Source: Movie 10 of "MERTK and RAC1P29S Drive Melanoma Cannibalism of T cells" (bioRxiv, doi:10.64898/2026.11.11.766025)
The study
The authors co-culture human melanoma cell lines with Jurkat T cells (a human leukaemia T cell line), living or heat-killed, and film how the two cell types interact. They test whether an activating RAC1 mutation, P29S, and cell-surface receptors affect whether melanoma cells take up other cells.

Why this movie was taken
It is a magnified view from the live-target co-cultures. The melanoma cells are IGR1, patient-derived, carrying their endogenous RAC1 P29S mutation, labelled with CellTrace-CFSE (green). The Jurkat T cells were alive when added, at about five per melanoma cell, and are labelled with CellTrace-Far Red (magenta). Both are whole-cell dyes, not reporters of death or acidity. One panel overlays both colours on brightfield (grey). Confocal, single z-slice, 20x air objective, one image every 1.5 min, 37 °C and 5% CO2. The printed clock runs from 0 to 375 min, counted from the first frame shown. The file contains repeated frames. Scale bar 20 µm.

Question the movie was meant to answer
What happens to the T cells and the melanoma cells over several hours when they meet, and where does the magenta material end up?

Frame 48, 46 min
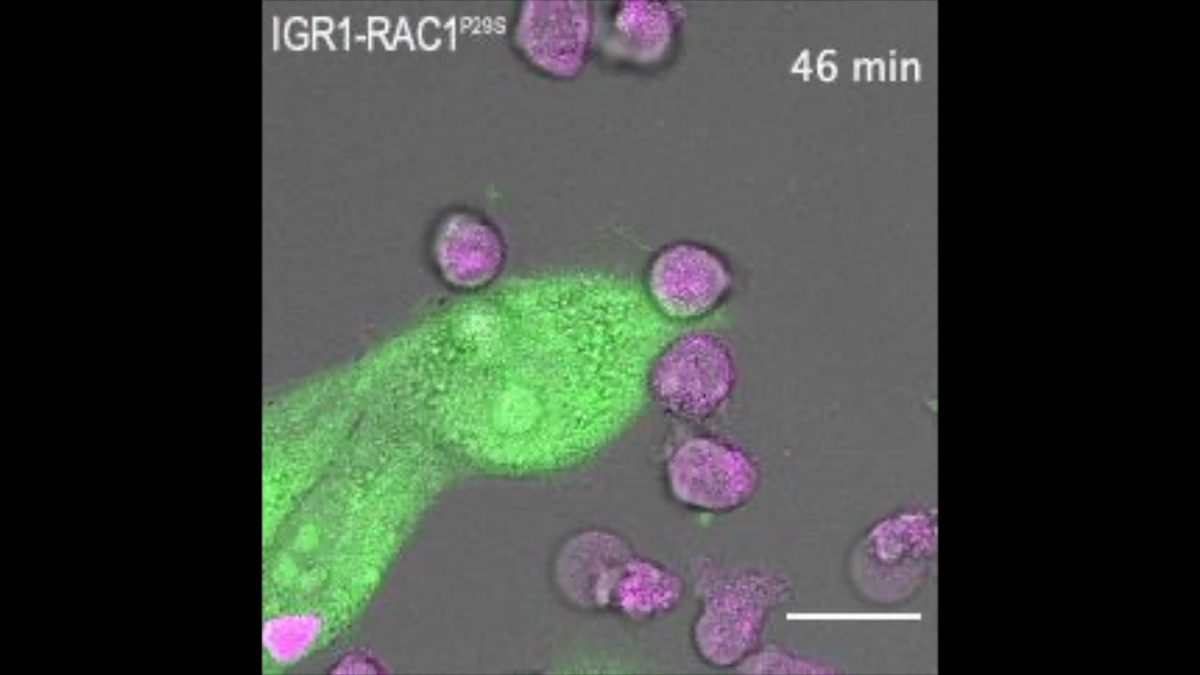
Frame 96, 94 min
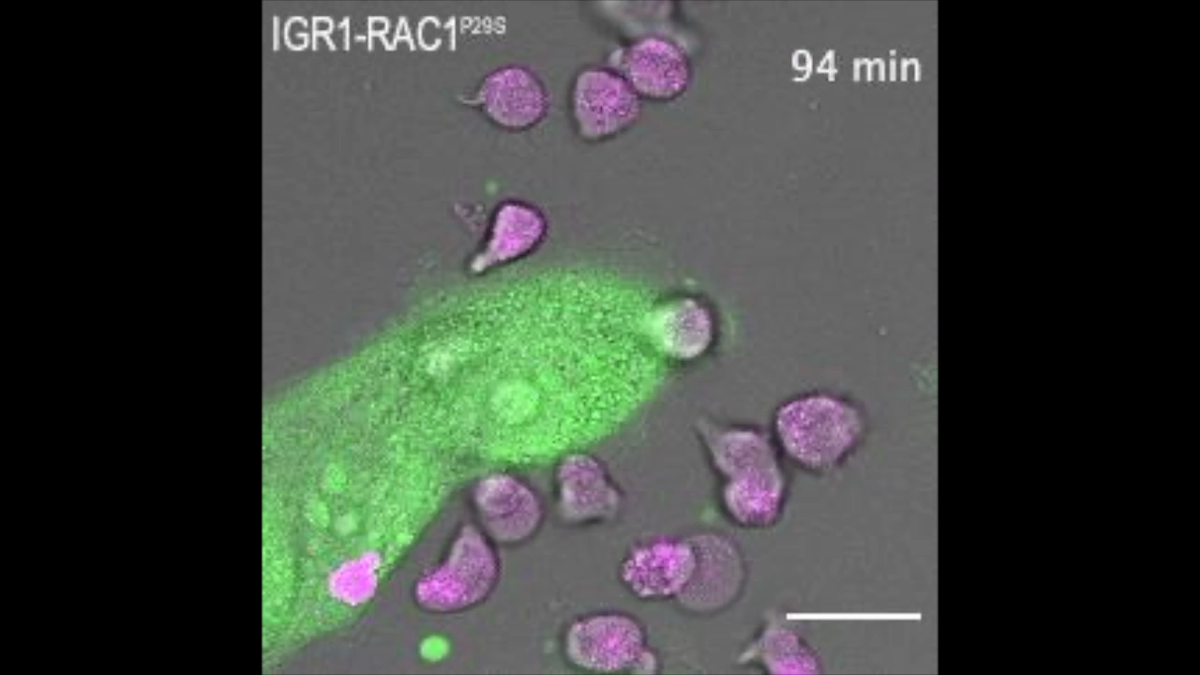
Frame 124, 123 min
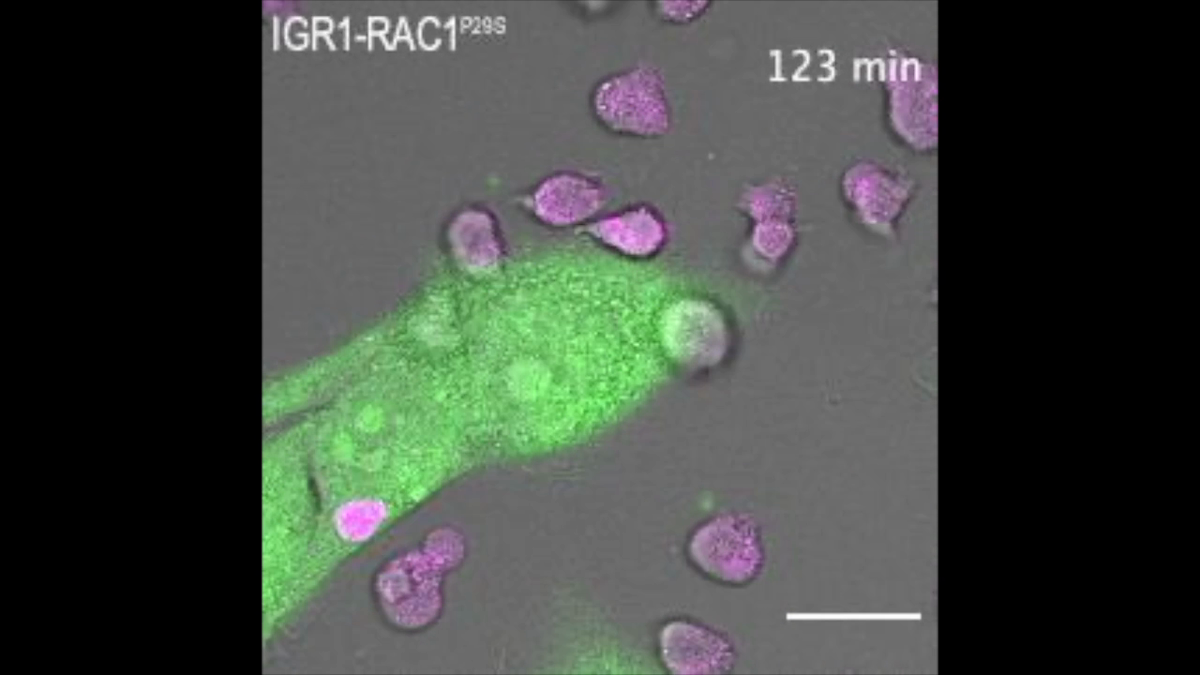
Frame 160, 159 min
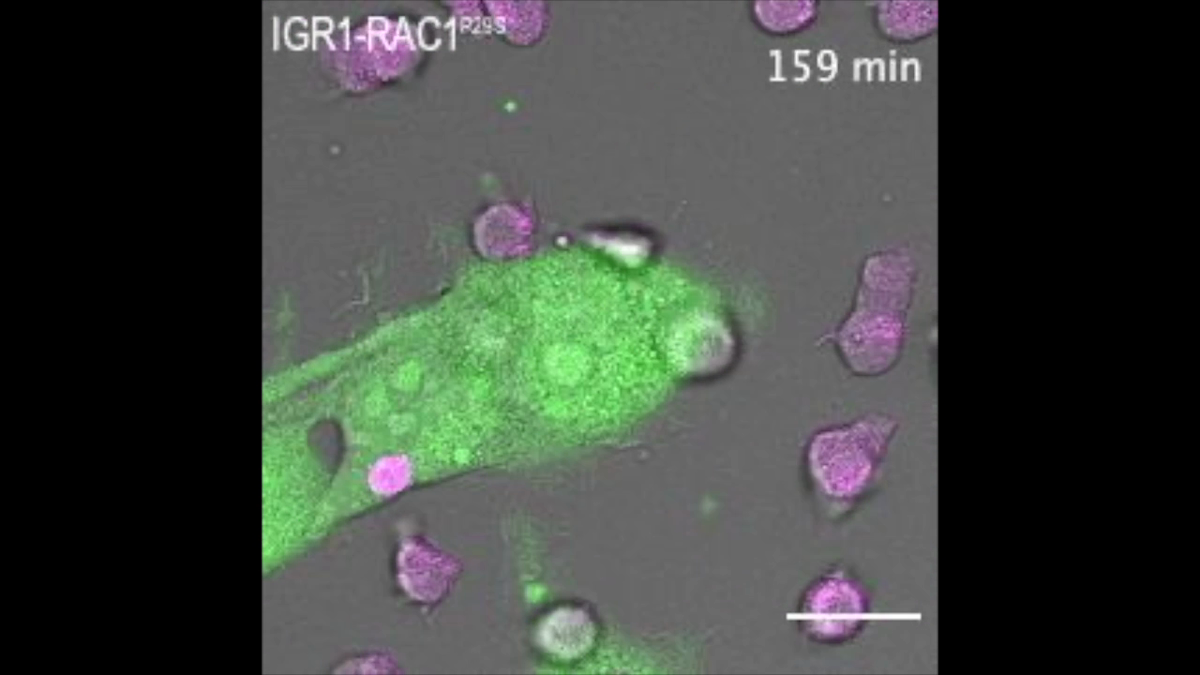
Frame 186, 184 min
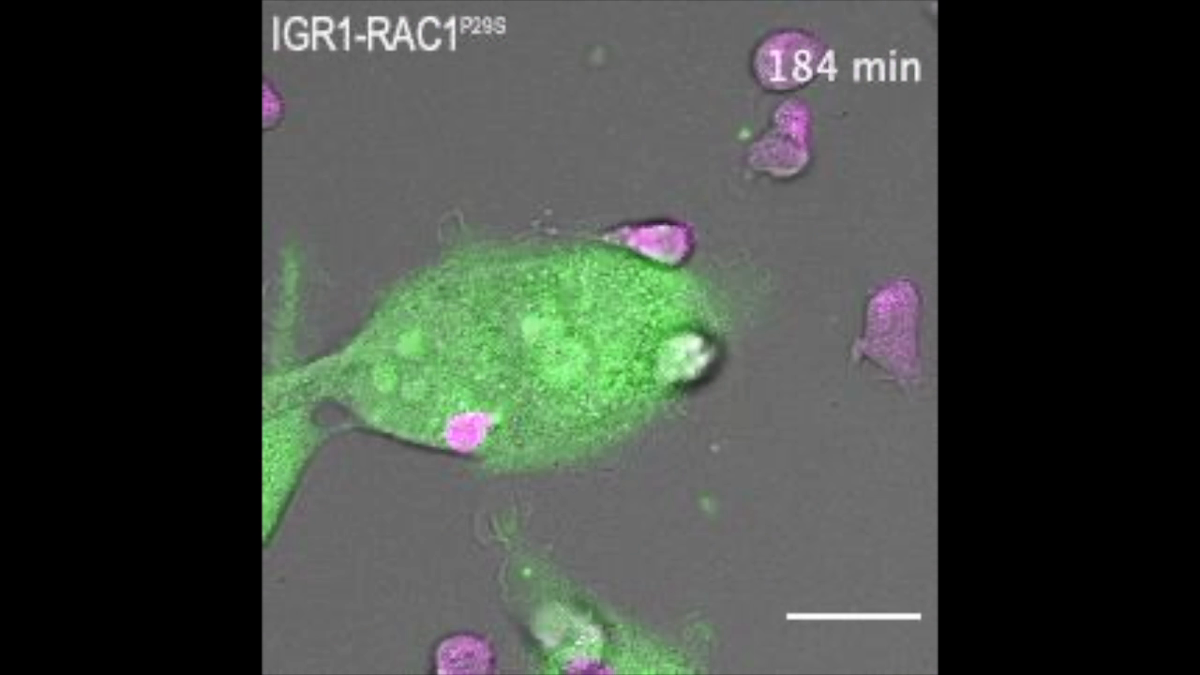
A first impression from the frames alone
A T cell held alive for about 2.5 h blebs and breaks up while still attached, and only its pieces then enter. Seen: docking from about 24 min, shape change still at 141 min, a smooth disc at 171 min, lobes by 174-184 min, separate pieces by 213-219 min lying in gaps in the CFSE. Inference: a slow contact-dependent death that makes food, rather than whole-cell live engulfment. Established: Fas, TRAIL or membrane nibbling could each kill a Jurkat cell. The cause is not shown, because T cells also die away from melanoma cells here.

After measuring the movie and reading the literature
Docked T cell dies, then pieces are eaten
In one of one case followed from start to finish, a living T cell that sat on a melanoma cell for about two and a half hours blistered and broke up, and small pieces then appeared inside the melanoma cell; the paper already shows this event, and whether the melanoma cell caused the death is untested.

The cause of this death cannot be tested here: there is no death reporter, no blockade, no z-stack and no Jurkat-only control, and my comparison of death in and out of contact lacks power.

What is seen concerns one T cell. It settles on the tip of a melanoma cell within 20 minutes, throws out protrusions as late as frame 143, and climbs partly over its host from about frame 80. Between frames 174 and 177 its outline becomes lobed, after about 150 min of contact, and it breaks into a cluster. Brightfield texture rises from about 12 to 18 and then 21 and stays high; an earlier single spike near frame 107 and some off-centre discs make this support rather than proof. By 215-219 magenta beads lie in gaps in the melanoma cell's green cytoplasm.

'Only its pieces enter' is not secure. The beads are about 14% of the intact cell's cross-section. A larger body stays on the host two more hours, and at about 359-362 a magenta oval, 7.6 µm across, lies in a void inside the cell. It is probably the rest of the corpse, since no free T cell was seen arriving; a newcomer from above is possible. A second T cell beside the same melanoma group blebs from frame 62, shrivels and is not eaten. So uptake followed blebbing in 1 of 2.

Both onsets seen in this field were beside a melanoma cell, which favours killing. Against it, a neighbour left the tip after about an hour still moving, dying T cells are also present away from melanoma cells, and in the wild-type RAC1 movie a T cell outside melanoma contact fragments and lies uneaten for about 100 minutes. That cell's earlier contacts were not tracked. With roughly 22 contact and 33 free T-cell hours, 2 against 0 could be chance. Background death on an avid eater is my leading reading at about 50%; contact killing is about 30%. No bite is seen before blebbing, weakly against lethal nibbling.

The authors report the event: Fig. S2B is this cell, and the text concludes the cells 'appear to kill and then eat'. Figs 2 and S3 do not compare death in and out of contact. FasL-linked Jurkat death in tumour co-culture and lethal nibbling by hyperactive Rac are in print. What remains is a caution: the killing claim needs a contact-time denominator and a death reporter.

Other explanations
(1) Contact-induced killing (Fas ligand, TRAIL or other), about 30%. FOR: 2 of 2 observed onsets in this field are beside a melanoma cell; the authors infer killing. AGAINST: one neighbour survived an hour at the tip; T cells die elsewhere. Exposure is roughly 22 T-cell hours in contact and 33 free. At 2 against 0 the one-sided P is about 0.16, not significant, and not in favour of equal rates either. Errors run both ways: contact hours include the already engulfed blob and omit T cells on top; several free cells came into view already dying (frame 35-41 is one), so free onsets are undercounted.

(2) Lethal nibbling, about 10%. FOR: same laboratory, hyperactive Rac in fly ovary. AGAINST: no piece from this T cell is seen inside before blebbing; beads follow blebbing by about 40 min. A single slice could miss small bites.

(3) Photodamage, dye stress or another cause, about 10%. AGAINST: most T cells remain motile to the end.

(4) Artefact. The paling from frame 80 is focus. Breakup is visible in brightfield over many unique frames, so it is not an artefact. Identity of the large body after frame 212 is not secure.

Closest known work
Nearest: the source preprint 10.64898/2026.11.11.766025 (opened in passages), the same cell and event. Left as new: only the measured delay, the later large body, the uneaten second blebbing cell and the missing contact-time denominator, each from one movie.

PMC13079925 (opened in passages): hyperactive Rac makes nibbling lethal in fly ovary, with shrinkage before caspase-dependent chromatin condensation. Same: Rac-driven eating linked to death. Differs: bites come before death; here uptake follows it.

PMC3108921 (opened in passages): HepG2 co-culture causes Jurkat apoptosis, reduced by anti-FasL. Differs: liver line, flow cytometry, no engulfment.

PMC8325834 (opened in passages): several cell lines engulf live, apoptotic and necrotic leukocytes, with positive correlation to target death overall but none in one 18 h test. Differs: no melanoma, no death tracked in contact.

PMC10453162 (opened in passages): melanoma lines engulf heat-killed cells of their own type; its references include Lugini 2006.

PMC4500923 and PMC9632905: abstracts only.

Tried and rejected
Swap of T cells during docking: not seen in sampled unique frames 20-204. Repeated frames: removed. Paling as death: it is focus, because protrusions continue to 143. Contact-against-free death rate: attempted, no conclusion. Whole-field death count in Movies 6 and 7: not possible by eye in the crowded P29S field, so P29S against WT death rate is untested. Texture curve as sole proof: rejected, because of the spike near frame 107 and off-centre discs. Searches cover only titles and abstracts of open PubMed Central papers; no other report of live-imaged T cell death on a melanoma cell followed by fragment uptake surfaced.

